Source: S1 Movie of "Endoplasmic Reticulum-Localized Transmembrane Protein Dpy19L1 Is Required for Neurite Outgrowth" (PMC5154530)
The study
Dpy19L1 is a protein with several predicted membrane-spanning segments, previously linked to neuronal migration in the developing mouse cerebral cortex. Where it sits inside cells was largely unknown. The authors examine its distribution in COS-7 cells (a monkey kidney-derived line) and in cultured mouse embryonic cortical neurons, and test what it does in neurons.

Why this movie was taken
It adds live imaging to the work on fixed, stained cells. COS-7 cells were transfected with two plasmids: mouse Dpy19L1 fused to GFP, and DsRed2-ER, a red fluorescent marker of the endoplasmic reticulum (ER). The same field is shown twice, side by side: left, green, Dpy19L1-GFP; right, magenta, DsRed2-ER (the panels are unlabelled; this assignment follows from the colours). Confocal imaging began 24 h after transfection, every 5 min for about 4 h; the clock is at the lower left of each panel. No scale bar is given.

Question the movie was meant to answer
Where is Dpy19L1-GFP in living cells, how does its distribution compare with that of the ER marker, and does either change over time?

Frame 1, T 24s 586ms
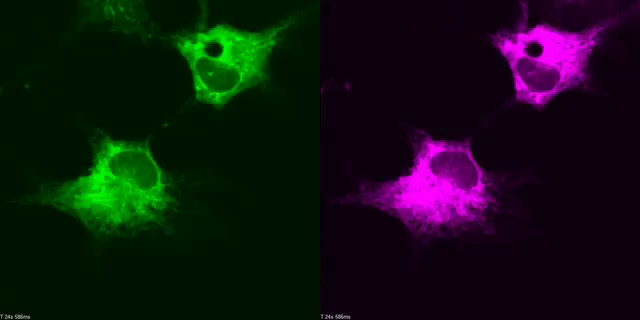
The endoplasmic reticulum (ER) is one continuous membrane system, running from the nuclear envelope into perinuclear sheets and peripheral tubules, which microtubules and motors keep extended. Multi-pass proteins are normally inserted into it during translation, then either stay or leave for the Golgi and beyond. The movie asks which of these Dpy19L1-GFP does. DsRed2-ER, typically a soluble protein kept in the lumen by a retrieval signal, provides the reference; a worm relative, DPY-19, is an ER glycosyltransferase.

At the start, about a day after transfection, Dpy19L1-GFP already occupies the ER in two well-expressing cells. It follows DsRed2-ER through the dense perinuclear region, into the frayed peripheral network and around the nucleus as a rim, as expected for protein in the nuclear envelope. Neither cell shows a separate plasma-membrane outline or an obvious Golgi-like cluster of Dpy19L1-GFP, although the marker's near-saturation hides fine differences. A spot inside the upper nucleus carries both proteins, perhaps an envelope infolding. The round body indenting that nucleus excludes both and is probably a vacuole. A third cell at the top edge has clear Dpy19L1-GFP but little DsRed2-ER, so the GFP pattern there is unlikely to be marker bleed-through.

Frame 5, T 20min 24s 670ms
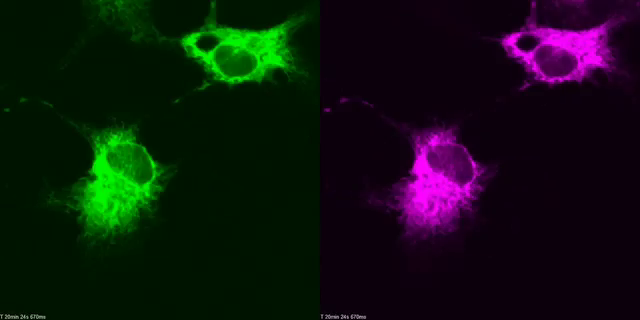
Both cells are changing shape, and the ER is remodelled with them, carrying Dpy19L1-GFP along. The lower cell draws in its broad left-hand ER extension and reduces the fainter right-hand one to a spike, while a dim ER lobe spreads below it. The upper cell pulls up its lower corner while its nucleus and ER shift away from the lower cell. Retraction of cell edges by actomyosin, with ER tubules following their microtubules and attachments, would explain this pace, though neither cytoskeleton is labelled.

Both proteins also occupy thin, beaded processes: one becomes traceable from the lower cell toward the upper left, and another, already faint at the start, links the two cells and stretches as they part. These are probably retraction fibres or narrow extensions holding ER. As the vacuole slides to the side of the upper nucleus and stretches, the nucleus loses its dent, suggesting the dent was mechanical.

Dpy19L1-GFP keeps matching DsRed2-ER in place, supporting ER residence, but not in brightness: GFP rises slightly in both cells while the marker dims by roughly a sixth. Focus or ER compaction should move both the same way, so neither alone explains this; bleaching of the marker and continued GFP accumulation are both possible.

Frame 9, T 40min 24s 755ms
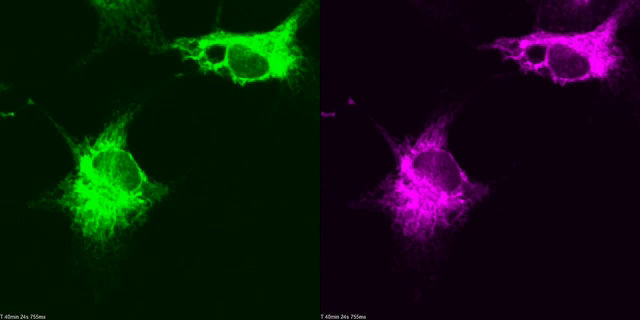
The lower cell has switched from drawing in to spreading again, and its ER moves out with it. From about 30 min a tapering fan of ER strands grows from above its nucleus toward the upper cell, along the line of the thread between them, while dimmer ER keeps reaching out below and to the right. Elsewhere, ER enters new protrusions by sliding along microtubules or riding their growing tips (PMC7090928), probably what happens here, though 5-min sampling cannot separate these. Its upper-left process straightens and kinks at a bright bead, with the outer beads nearly isolated, suggesting a fibre under tension that is thinning.

The upper cell elongates, thickening its ER-filled arm to the upper right. Its opposite end thins into coarse loops, perhaps a sparser tubule network or ER draped around small vacuoles. The large vacuole rounds up again, separated from the nucleus by a thin ER-positive partition.

Dpy19L1-GFP and DsRed2-ER occupy the fan, arm and loops alike, so Dpy19L1-GFP remains with the ER as it reorganises, even though the marker goes on dimming and GFP brightening in both cells.

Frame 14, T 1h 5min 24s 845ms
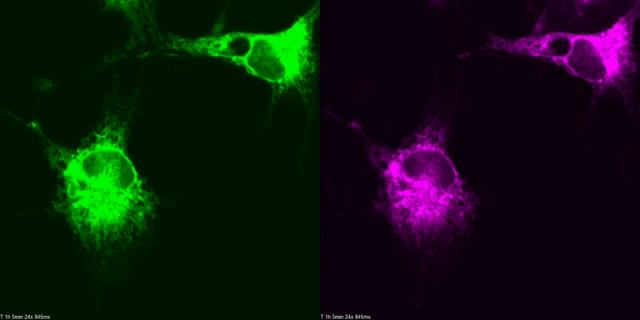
The upper cell is becoming polarised and probably migrating, with its ER redistributed along the new axis. By now its nucleus has moved about one nuclear length from its starting place, away from the tapering end; dense ER stays packed ahead of it, and the coarse rear loops are drawn into strands along a narrowing tail. Traction at the front stretching an attached rear would explain this. From about 45 min thin ER-containing processes also lengthen below the front.

The lower cell pulls in its side corners. The right one first opens from a hazy patch into separate strands, then withdraws by 65 min, while the fan above the nucleus loosens into a net. Its spreading was therefore local and reversible. Its upper-left process is again traceable through the beads, so the ER in it thinned and refilled without the process breaking.

Dpy19L1-GFP and DsRed2-ER still match in tail, net and processes. Their relative brightness has shifted further toward GFP by a similar factor in both cells, as expected from marker bleaching or general GFP accumulation but not from relocation. The GFP-rich strands beside the tail, with little marker, probably belong to the third cell.

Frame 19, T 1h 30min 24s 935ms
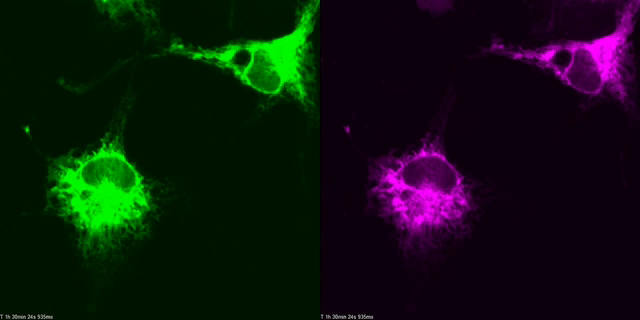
The lower cell is rounding up its ER on one side, probably as attachments at the edge release or ER tubules lose their hold there, and starting to extend it on the other. The upper-left process drains in order: its outermost stretch fades by about 1h 15min, then its broad base withdraws, leaving one bright bead on a barely visible thread. The bead does not move toward the cell, so its tip is probably still anchored while the ER between is thinned. Above the nucleus, the fan narrows to a thin strand that reaches the upper cell's tail, and from about 1h 25min loops of ER sprout on the right. The nucleus flattens against the dense ER beneath it.

The upper cell stays stretched, but its nucleus elongates and no longer advances, so its migration has paused. Its vacuole shrinks slightly. The longest process below its front keeps its length while its ER thins to faint segments, and shorter strands fringe the nucleus.

Dpy19L1-GFP and DsRed2-ER match even in the isolated bead. A GFP-positive process with a bulbous end becomes continuous left of the tail, then draws back. It lacks visible marker, so it probably belongs to the third cell, and its ER identity cannot be tested here.

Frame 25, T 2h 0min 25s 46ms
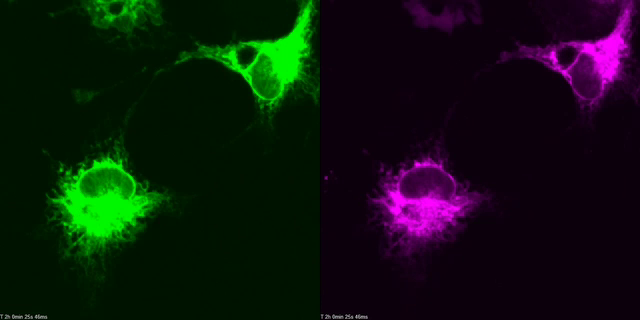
The lower cell reclaims its last upper-left process while pushing ER out on its opposite side. The bead, until now held in place, creeps inward until about 1h 50min, then jumps toward the cell body, leaving only faint granules by 2h. This fits recoil after the anchor released, though ER could have slid along the thread. Meanwhile, frayed ER tubules on the right gather into a pointed extension, probably along bundled microtubules.

The upper cell's tail becomes a smooth concave edge continuing into an ER-filled strand that reaches the lower cell's fan, as expected of a contractile margin stretched between adhesions. Its nucleus turns upright and short ER strands sprout beneath it.

Dpy19L1-GFP and DsRed2-ER still match in both cells, and their brightness ratio has nearly stopped changing, but two exceptions appear. Marker-only puncta move left of the lower cell, perhaps DsRed2 in lysosomes or shed fragments. In the third cell, now further into view, Dpy19L1-GFP is lacy while the marker is a dim, even haze; swollen ER lumen outlined by membrane protein could explain this, but so could mislocalised marker.

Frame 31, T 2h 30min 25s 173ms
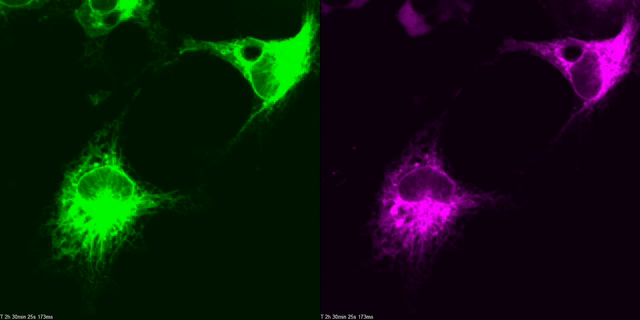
The ER link between the two main cells is lost on one side while they extend toward each other on the other. The arching strand from the upper cell's tail to the lower cell's fan thins from about 2h 15min and parts by 2h 25min, its stub shortening onto the fan; a snapped process or ER withdrawn from an intact one would look alike. The short strands beneath the upper nucleus meanwhile gather by about 2h 5min into one process, which lengthens along a curve and by 2h 30min is a thin, taut strand aimed at the lower cell's right-hand extension. Tubules are probably bundling along microtubules, or filling an existing thin process. The smooth arcs on both sides of the dark gap might also trace an untransfected neighbour.

The lower cell's ER opens from a frayed mass into a spread network. Small round cavities rimmed by both proteins open beside its nucleus by about 2h 10min, and bright globules stand out there by 2h 30min, perhaps locally swollen lumen; GFP saturation hampers comparison. Elsewhere Dpy19L1-GFP matches DsRed2-ER.

In the third cell the mismatch sharpens: DsRed2 collects in a smooth patch while dense Dpy19L1-GFP lies elsewhere, and its fine GFP lace begins to border a nucleus-sized dark round area.

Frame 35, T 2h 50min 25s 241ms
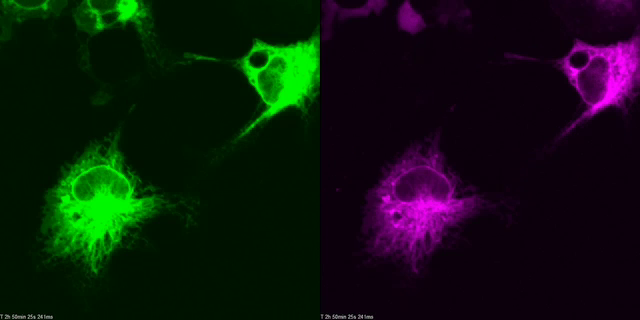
The upper cell is withdrawing its left-hand tail while its ER fills the process beneath the nucleus. The tail's broad base drains toward the cell body, leaving by 2h 50min a denser outer stretch joined by a faint neck. The outer end is probably still anchored while ER and cytoplasm withdraw behind it. The lower process thickens from a thin strand into a dense bundle, but its faint tip does not clearly advance, so this is loading more than growth. As the tail empties, the nucleus starts to move away again after a pause of about an hour and a half, and becomes lobed, denting beside the vacuole, as expected from squeezing or changing cytoskeletal tension.

The lower cell's ER stays spread, opening into loose loops on the right and narrowing to a spike above. One marker-bright globule remains beside the nucleus while others fade, and a small rimmed cavity reopens nearby, so any luminal swelling was partly transient or left focus.

Dpy19L1-GFP matches DsRed2-ER throughout these changes. At the top edge, a neighbouring cell now also shows smooth marker beside a GFP-positive nuclear rim, so the third cell's mismatch is not unique. The third cell's GFP lace wraps a nucleus-sized dark area, perhaps an unlabelled rounded neighbour or a very large vacuole.

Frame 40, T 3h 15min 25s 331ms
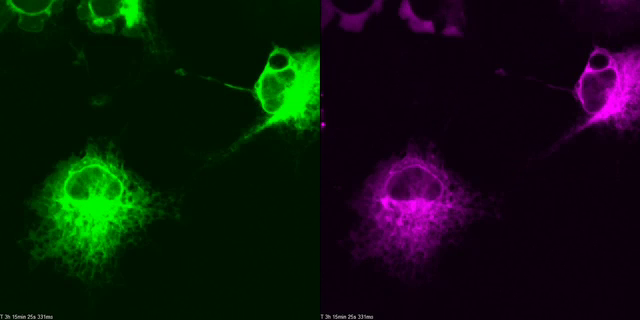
The lower cell relaxes into a rounder, evenly spread shape, and its ER changes from radial strands into a looped tubular network. Smooth haze carrying both proteins appears at its lower-left margin by about 2h 55min, then loops open there, as if ER sheets were giving way to tubules, or tubules were filling a thin, newly spread lamella. The spike above and the small cavity are lost, while one globule persists beside the nucleus.

The upper cell pulls further from its tail, which thins to a thread with separate ER-filled segments. The terminal knob barely moves, supporting continued anchorage. The process beneath its nucleus becomes dimmer without shortening, so its loading reverses; its thin tip comes up to the lower cell's right-hand ER by about 3h 10min, apparently touching it, though a flat image cannot show contact. Short ER strands spread beside its base.

Dpy19L1-GFP matches DsRed2-ER in network, thread and knob. In the top-edge cells the smooth marker patches carry only faint Dpy19L1-GFP with little or no brighter edge, while GFP is strong in the nuclear rims and in a dense mass. Swollen lumen and mislocalised marker therefore both remain possible. The third cell's fine GFP lace fades, through withdrawal or loss of focus.

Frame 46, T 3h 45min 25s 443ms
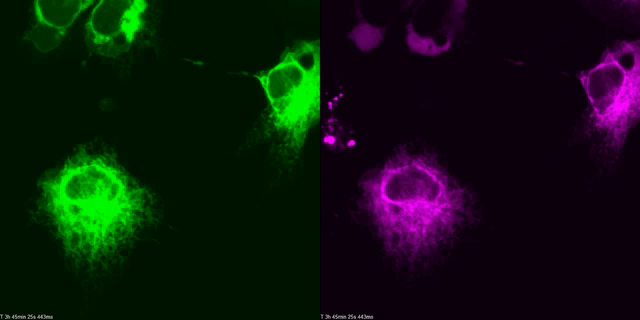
The upper cell replaces its single lower process with a broad ER front. The process tip stays beside the lower cell's ER until about 3h 25min, then the process fades and shortens over the next 15 min. Dpy19L1-GFP and DsRed2-ER meanwhile enter a fan of fine strands that lengthens beneath the nucleus, probably along splayed microtubules in a newly spread lamella. The vacuole slides round the nucleus, which becomes less lobed; a line carrying both proteins still crosses it, probably a fold of the envelope left by the denting. The nucleus keeps moving away as the tail thread breaks into faint segments and its knob stretches and creeps inward, so its anchorage is no longer firm.

The lower cell draws in its lower-left lamella and right-hand strands, compacting the looped ER around its nucleus. Both proteins follow, so Dpy19L1-GFP still behaves as an ER resident.

At the left edge, marker-only puncta enter as a shifting cluster, probably lysosomes of an otherwise unseen cell, where red proteins can outlast GFP (PMC9385206), though debris remains possible. In the top-edge cells, smooth marker fills bulges faintly bounded by GFP, which would fit swollen lumen, but the dense GFP mass lacks comparable marker; overexpressed membrane protein may have stacked ER there.

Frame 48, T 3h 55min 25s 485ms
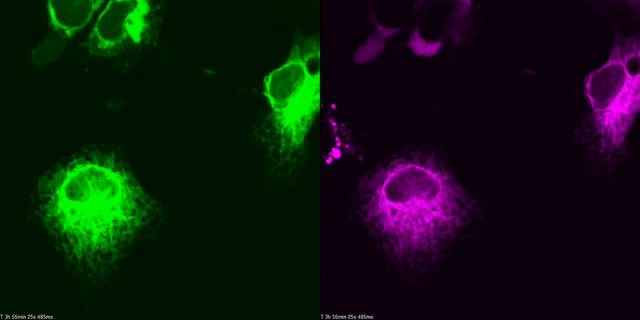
The ER in both main cells keeps remodelling locally while its overall layout holds. The upper cell's fan loosens into fine strands and loops beneath the nucleus, probably as tubules branch and fuse in the thin lamella. Its pointed rear corner rounds off, leaving a small ER ring against the nucleus, whose crossing fold disappears, and the tail knob moves inward as the thread fades, so the remnant is being reclaimed or has detached. In the lower cell, loops open briefly at the left margin, then blur, while the nucleus keeps its flattened side against the dense ER. Since the start the upper nucleus has travelled about one and a half nuclear lengths and the lower nearly one in roughly the opposite direction, so the cells have moved apart and the shift is not stage drift.

In a top-edge cell, the smooth marker bulge elongates away from the nucleus on a narrow neck. Its GFP is now faint and even, without a clear rim, which weakens my swollen-lumen reading; a bleb holding mislocalised marker is also possible. The marker-only puncta rearrange but stay clustered, as organelles in one cell would.

After almost four hours, Dpy19L1-GFP still matches DsRed2-ER in both main cells, supporting stable ER residence, though overexpression could mask a minor pool elsewhere.

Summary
The ER is a continuous membrane network running from the nuclear envelope into sheets and tubules, probably stretched along microtubules as the cell edge moves. Dpy19L1-GFP already occupied it with DsRed2-ER in both main cells at the start. The lower cell drew in its left extension by 20 min, grew an ER fan above its nucleus by 40 min, and lost its upper-left process between about 1h 15min and 2h. Its frayed ER opened into a spread, looped network by 3h 15min, then partly compacted. The upper cell migrated in two steps: its nucleus advanced about one nuclear length in the first hour, paused behind a long tail, and moved on from about 2h 40min as the tail withdrew. An ER strand joining the two cells parted by 2h 25min; a new process from the upper cell reached the lower cell's ER by about 3h 10min, then gave way to a broad ER fan by 3h 45min. Changing adhesion, contraction and microtubule transport could drive this remodelling, but none was labelled live. Dpy19L1-GFP followed the marker throughout in these two cells.

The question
Dpy19L1-GFP lies mainly in the ER, including the nuclear envelope, dense perinuclear ER and peripheral tubules. In both main cells its pattern tracks DsRed2-ER from start to end (pixel correlation 0.91 to 0.97), with no visible transfer to a Golgi-like cluster or plasma-membrane outline. Position changes only as the ER changes shape. Brightness does change: over about the first 1h 40min the GFP-to-marker ratio roughly doubles in both cells, as GFP rises by about 30 to 40% and the marker falls by about a quarter, then it levels off. Marker bleaching plus GFP accumulation would explain this; it is not relocation. The movie answers clearly for these two cells, but only partly for the protein in general. Top-edge cells show no correlation between the two proteins from about 2h. Overexpression and GFP saturation could hide a minor pool, and resolution cannot separate closely apposed membranes. Endogenous protein and neurons are not tested here.

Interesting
1. In the top-edge cells, smooth DsRed2-ER patches separate from Dpy19L1-GFP, which marks nuclear rims and a dense mass. Patches with GFP at their edge would suggest swollen lumen, but the edge is weak and absent by 3h 55min. Stacked ER membrane, as another overexpressed ER membrane protein induces (PMC2737311), could explain the dense mass; marker in blebs or cytosol remains possible, and I am unsure which. Electron microscopy of the same cells, a second ER marker and lower expression would distinguish these.

2. ER filled and left thin processes reversibly: the lower cell's upper-left process drained while its bead lingered, and the upper cell's lower process loaded, then dimmed before shortening. ER supply may therefore be partly independent of process length. I am moderately sure, since focus could contribute. Imaging plasma membrane, microtubules and ER every few seconds, with and without low-dose nocodazole, would test this.

3. Marker-only puncta clustered at the left edge by 3h 55min. They may be lysosomes, where red fluorescent proteins resist digestion better than GFP (PMC9385206), but debris is possible and confidence is low. LysoTracker or LAMP1 labelling, and blocking autophagy, would test this.

